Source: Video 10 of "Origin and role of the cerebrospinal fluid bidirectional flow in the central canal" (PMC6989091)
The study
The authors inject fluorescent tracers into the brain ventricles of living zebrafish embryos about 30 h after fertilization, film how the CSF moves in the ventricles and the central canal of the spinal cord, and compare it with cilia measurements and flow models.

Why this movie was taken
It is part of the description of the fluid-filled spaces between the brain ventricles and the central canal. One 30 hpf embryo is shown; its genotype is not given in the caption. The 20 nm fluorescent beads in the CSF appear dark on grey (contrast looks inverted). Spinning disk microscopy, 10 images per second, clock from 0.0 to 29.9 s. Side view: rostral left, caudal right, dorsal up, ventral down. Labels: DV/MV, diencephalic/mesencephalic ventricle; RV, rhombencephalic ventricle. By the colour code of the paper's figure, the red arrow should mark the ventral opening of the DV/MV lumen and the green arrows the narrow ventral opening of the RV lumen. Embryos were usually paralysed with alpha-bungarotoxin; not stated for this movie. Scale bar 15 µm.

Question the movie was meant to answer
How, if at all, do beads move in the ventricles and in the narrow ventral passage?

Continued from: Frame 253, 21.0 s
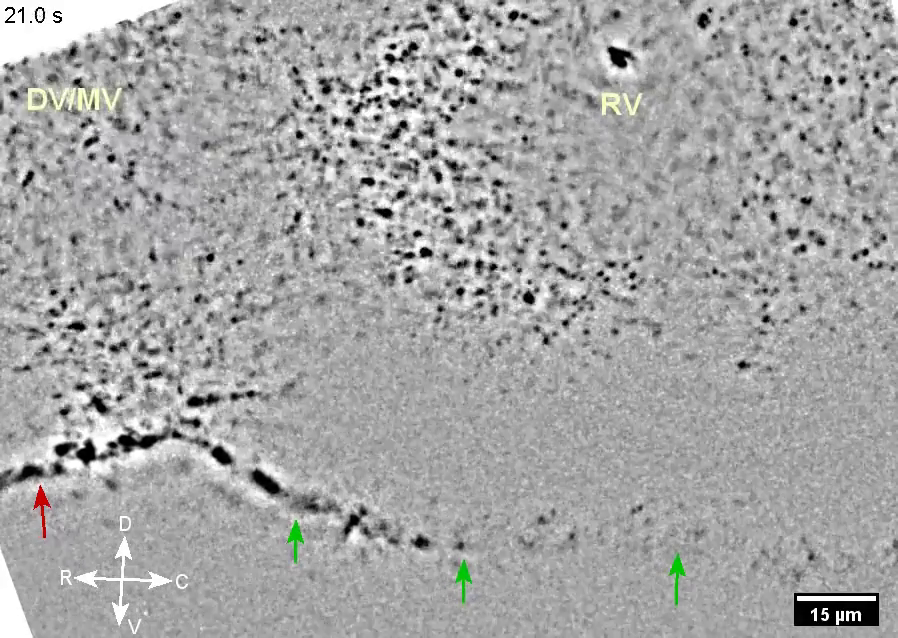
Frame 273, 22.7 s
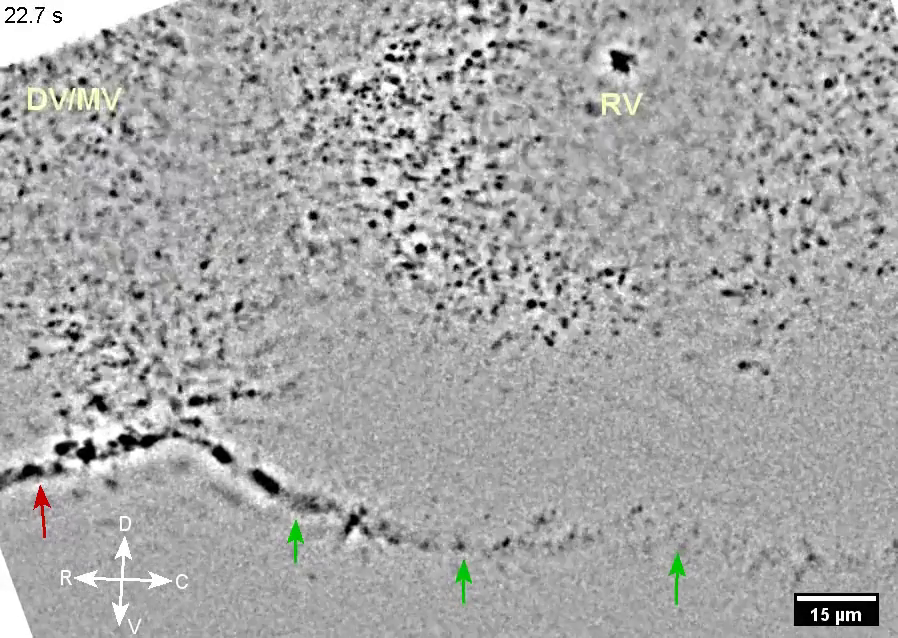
CSF in the ventral passage carries the cluster caudally beyond the fixed clusters, toward the central canal. It barely advances until 21.6 s, hops dorsally and back by about 2 µm, then accelerates after 22.0 s to about 20 µm/s, passing a persistent speck near 22.2-22.4 s. By 22.7 s it lies about 16 µm caudal of its start, and the original site has faded. The mean of roughly 9 µm/s is far too fast for diffusion, and the path is continuous between frames. The uneven pace suggests holding near the wall followed by release into a faster stream. Ciliary drive is a plausible source, given the motile floor-plate cilia known from the zebrafish central canal, which tilt caudally [PMC6089837], but cilia are not visible.

At the same time, a dorsal bead near the caudal arrow travels about 9 µm rostrally in little more than a second. Fluid thus moves in opposite directions at different depths of the passage, which favours a locally driven circulation over an incomplete oscillation.

The RV, by contrast, keeps its back-and-forth motion: the rostral mobile bead still turns every 0.65 s, and a large bead moves 1-2 µm rostrally by 21.8 s and partly returns.

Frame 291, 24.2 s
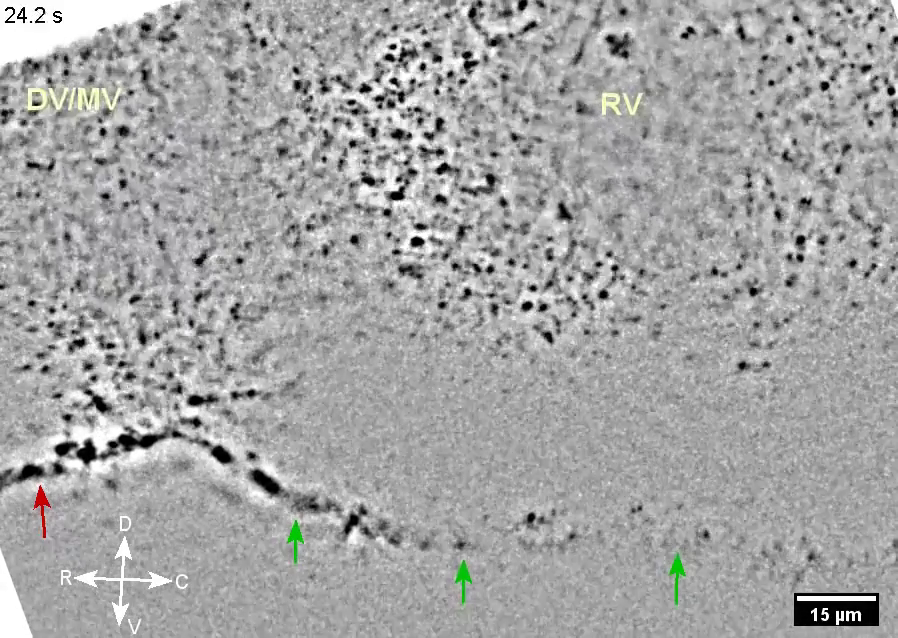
CSF in the ventral passage carries the cluster another 7 µm caudodorsally, to a persistent speck that it reaches by 23.4 s and where it then stays to 24.2 s. The halt, at the dorsal edge of its path, fits capture at the wall or slower flow there. It does not mean that the fluid stops: a smaller bead ahead of it runs along the ventral side, reaches the caudal arrow region at about 17 µm/s, and appears as the dark spot just beyond that arrow by 24.0 s. Transport toward the central canal is therefore reported by more than one particle.

At the DV/MV floor, another cluster, not clearly traceable before 23 s, is swept along the floor to the bend, repeating the fast delivery seen at 9.4 s.

In the RV, the high aggregate rises 2-3 µm and pales, probably leaving the focal plane. Two large beads at the rostral margin rise 1-2 µm, mostly by 23.7 s, while ventral ones barely shift. This fits another weak local drift left by uneven pulses, and still shows no closed circuit. The passage-entrance clusters remain fixed.

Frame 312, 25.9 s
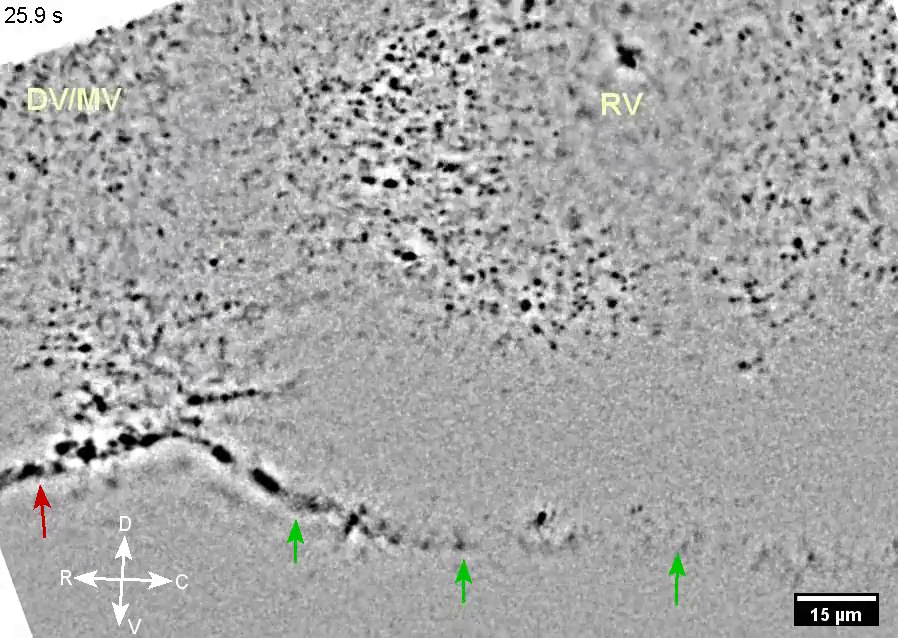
CSF along the rostral RV margin moves neighbouring beads in opposite directions, so the current varies over less than about 10 µm. One large bead beside an immobile neighbour rises by about 2 µm between its continuing pulses, while another just ventral to it sinks nearly 3 µm and edges rostrally. Local shear from a weak eddy could do this, as could Brownian motion plus unequal pulses, and no loop closes. The high aggregate sinks about 2 µm, mostly after 24.8 s, and darkens again. Its return supports the earlier reading that it had left the focal plane, and shows wandering rather than sustained transport.

In the ventral passage, the stalled cluster shifts about 2 µm further caudally near 25.3 s and then stays, as a slow, sticky contact would allow. The smaller bead beyond the caudal arrow keeps going, nearly 8 µm caudally between 24.3 and 25.2 s, and then fades from view, probably leaving the focal plane. Transport continues there although the large particle is held.

At the bend, the cluster delivered along the DV/MV floor does not enter. It turns dorsally and then rostrally, back into the DV/MV, so this eddy also returns material and makes entry to the passage selective or chancy.

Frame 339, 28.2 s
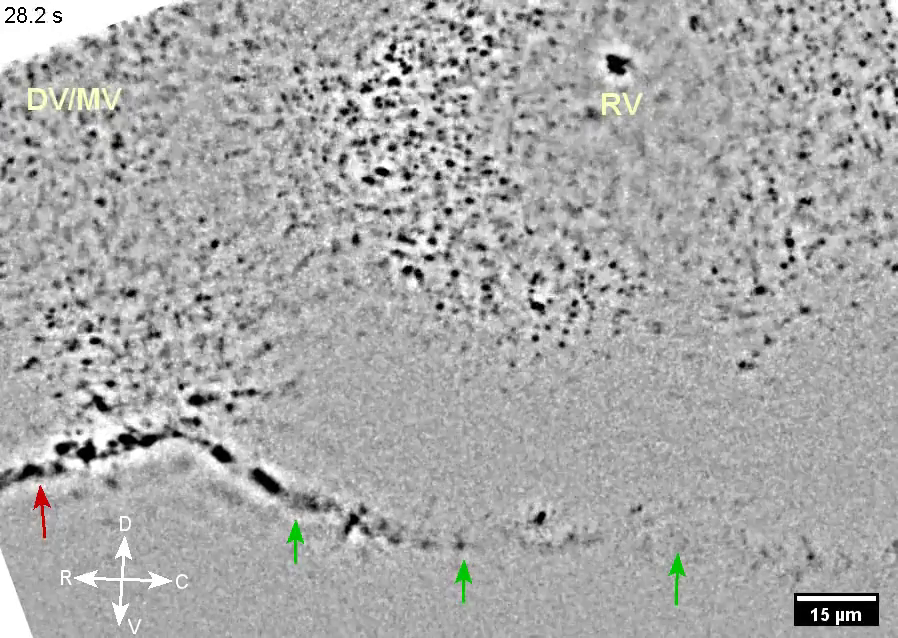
CSF in the RV drifts slowly and in different directions along neighbouring paths, while the pulse goes on underneath. At the rostral margin the upper large bead still turns caudally near 26.5, 27.1 and 27.8 s, yet rises another 2-2.5 µm, mostly by 26.3 s, while the one ventral to it sinks about 3-4 µm, mostly by 26.7 s. The pair ends about 20 µm apart, and the upper bead's immobile neighbour stays put, so the fluid is moving, not the tissue. Near the ventral end of the dense group a large bead creeps about 2 µm caudally, and the high aggregate, nearly still until 27.0 s, shifts almost 2 µm rostrally and ventrally. Some of these paths could belong to one slow eddy, but the rising bead does not fit it and no loop closes.

In the ventral passage, the stalled cluster stays where its track ended, which favours adhesion to the wall. Small beads still pass it: ventral ones move caudally at about 10 µm/s around and beyond the caudal arrow, with only faint streaks in the narrower stretch before it. The stall thus belongs to one particle and not to the fluid.

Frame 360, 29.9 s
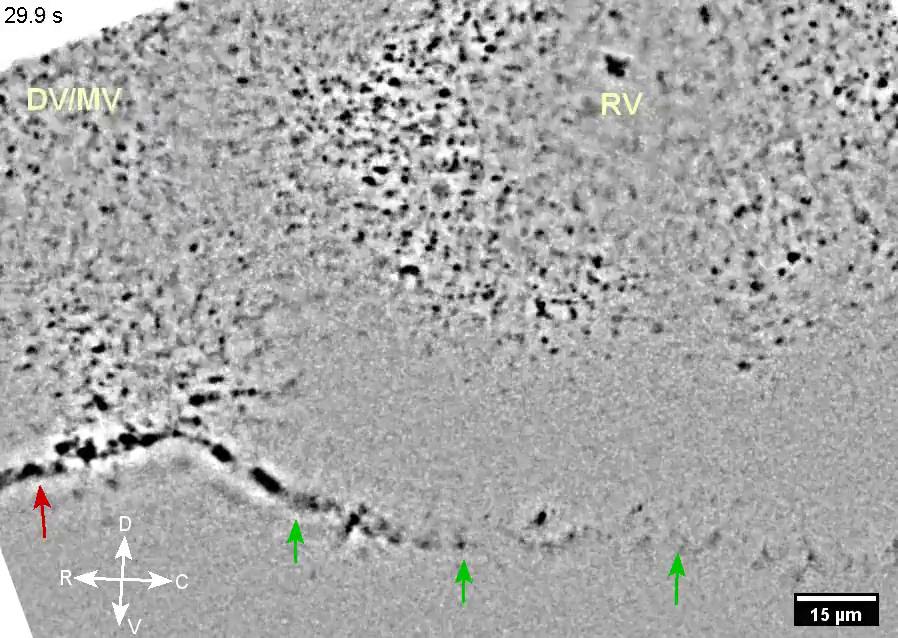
CSF at the rostral RV margin keeps its pulse, and the divergent drift of the last interval does not continue. A bead beside its stuck neighbour still moves caudally and back by about 2 µm, with caudal turns near 28.4, 29.1 and 29.7 s, but ends within about 1 µm of its start. The large beads farther ventrally shift by about 1 µm, and the high aggregate changes outline almost in place. The earlier shear was therefore transient or local, which argues against a sustained vortex in this part of the RV. A heartbeat remains the likeliest driver, since the rhythm of about 0.65 s has held for the whole movie.

In the ventral passage, the entrance clusters, the stalled cluster and the clearest specks stay fixed, while faint ventral beads run caudally between the middle and caudal arrows at more than 20 µm/s. Over 30 s, the movie thus supports two kinds of motion: oscillation with uneven drift in the ventricles, and directed caudal transport along the ventral side of the narrow passage, with rostral movement on its dorsal side near the caudal arrow. Caudally tilted floor-plate cilia could drive the second, but cilia are not imaged here.

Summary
CSF in this embryo fills the ventricles and a narrow ventral lumen leading caudally toward the central canal, and its beads report two kinds of flow. In the RV and much of the DV/MV, CSF shuttled beads rostrocaudally, in phase, about 1.55 times per second; strokes reached 2-4 µm at the rostral RV margin and faded ventrally and caudally. Heartbeat is the likely driver, although no heart is visible. Unequal strokes left slow, changeable drift, and no closed circulation appeared in the RV. At the DV/MV floor, a cluster was swept to the bend by 9.4 s, circled in a vortex at about one turn per second until 15 s, then entered the passage. It advanced stepwise, some 55-60 µm in about 8 s, and stuck to a speck at 23.4 s; a short gap near 16 s leaves slight doubt about identity. A second cluster reached the bend near 24 s but turned back. Smaller beads ran caudally along the ventral passage throughout, at about 15-25 µm/s, while dorsal beads near the caudal arrow moved rostrally at about 5-8 µm/s. Clusters lining the entrance stayed fixed.

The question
The movie answers it well. Beads in the ventricles mostly oscillate, at a period of about 0.65 s that never lapses. Beads in the narrow ventral passage are transported: ventral ones caudally, seen best at 10.7-11.5 s and 22.4-24.0 s, and dorsal ones rostrally near its caudal part, at 0-1.8 s, 8.1-9.1 s and 21.4-22.6 s. The large cluster shows that material can pass from the DV/MV floor into the passage. The movie shows no cilia and no heart. In a companion movie, RV beads in an embryo with heartbeat pulse at about 1.9 Hz and DV beads in one with a stopped heart show only weak motion, which supports a cardiac pulse. Ciliary drive in the passage is inferred from its direction and steadiness.

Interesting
1. Opposite flow coexists in the passage, like the ventral-caudal and dorsal-rostral flow of the central canal [PMC6143598]. I am confident of the directions, less of the cause. One study found brain ventricle cilia immotile at 27 hpf [PMC4915066], so motile cilia may begin on this ventral floor. Image labelled cilia and beads together here, with the heart stopped and in cilia mutants.

2. A vortex at the bend held one cluster for about five turns before entry and sent a second back. Its 1 s turn differs from the 0.65 s pulse, so it is probably not cardiac. It may sort or delay material entering the canal. Release many beads at the floor and measure residence time and the fraction that enters, with and without motile cilia.

3. Large clusters stick along the passage while small beads flow past. Their fixity is certain; the cause is not. Sticky wall or secreted material is possible, including SCO-spondin, which the floor plate secretes and which forms the Reissner fiber by 24 hpf [PMC6089837]. Label SCO-spondin and beads together, and compare *sspo* mutants or passivated beads.

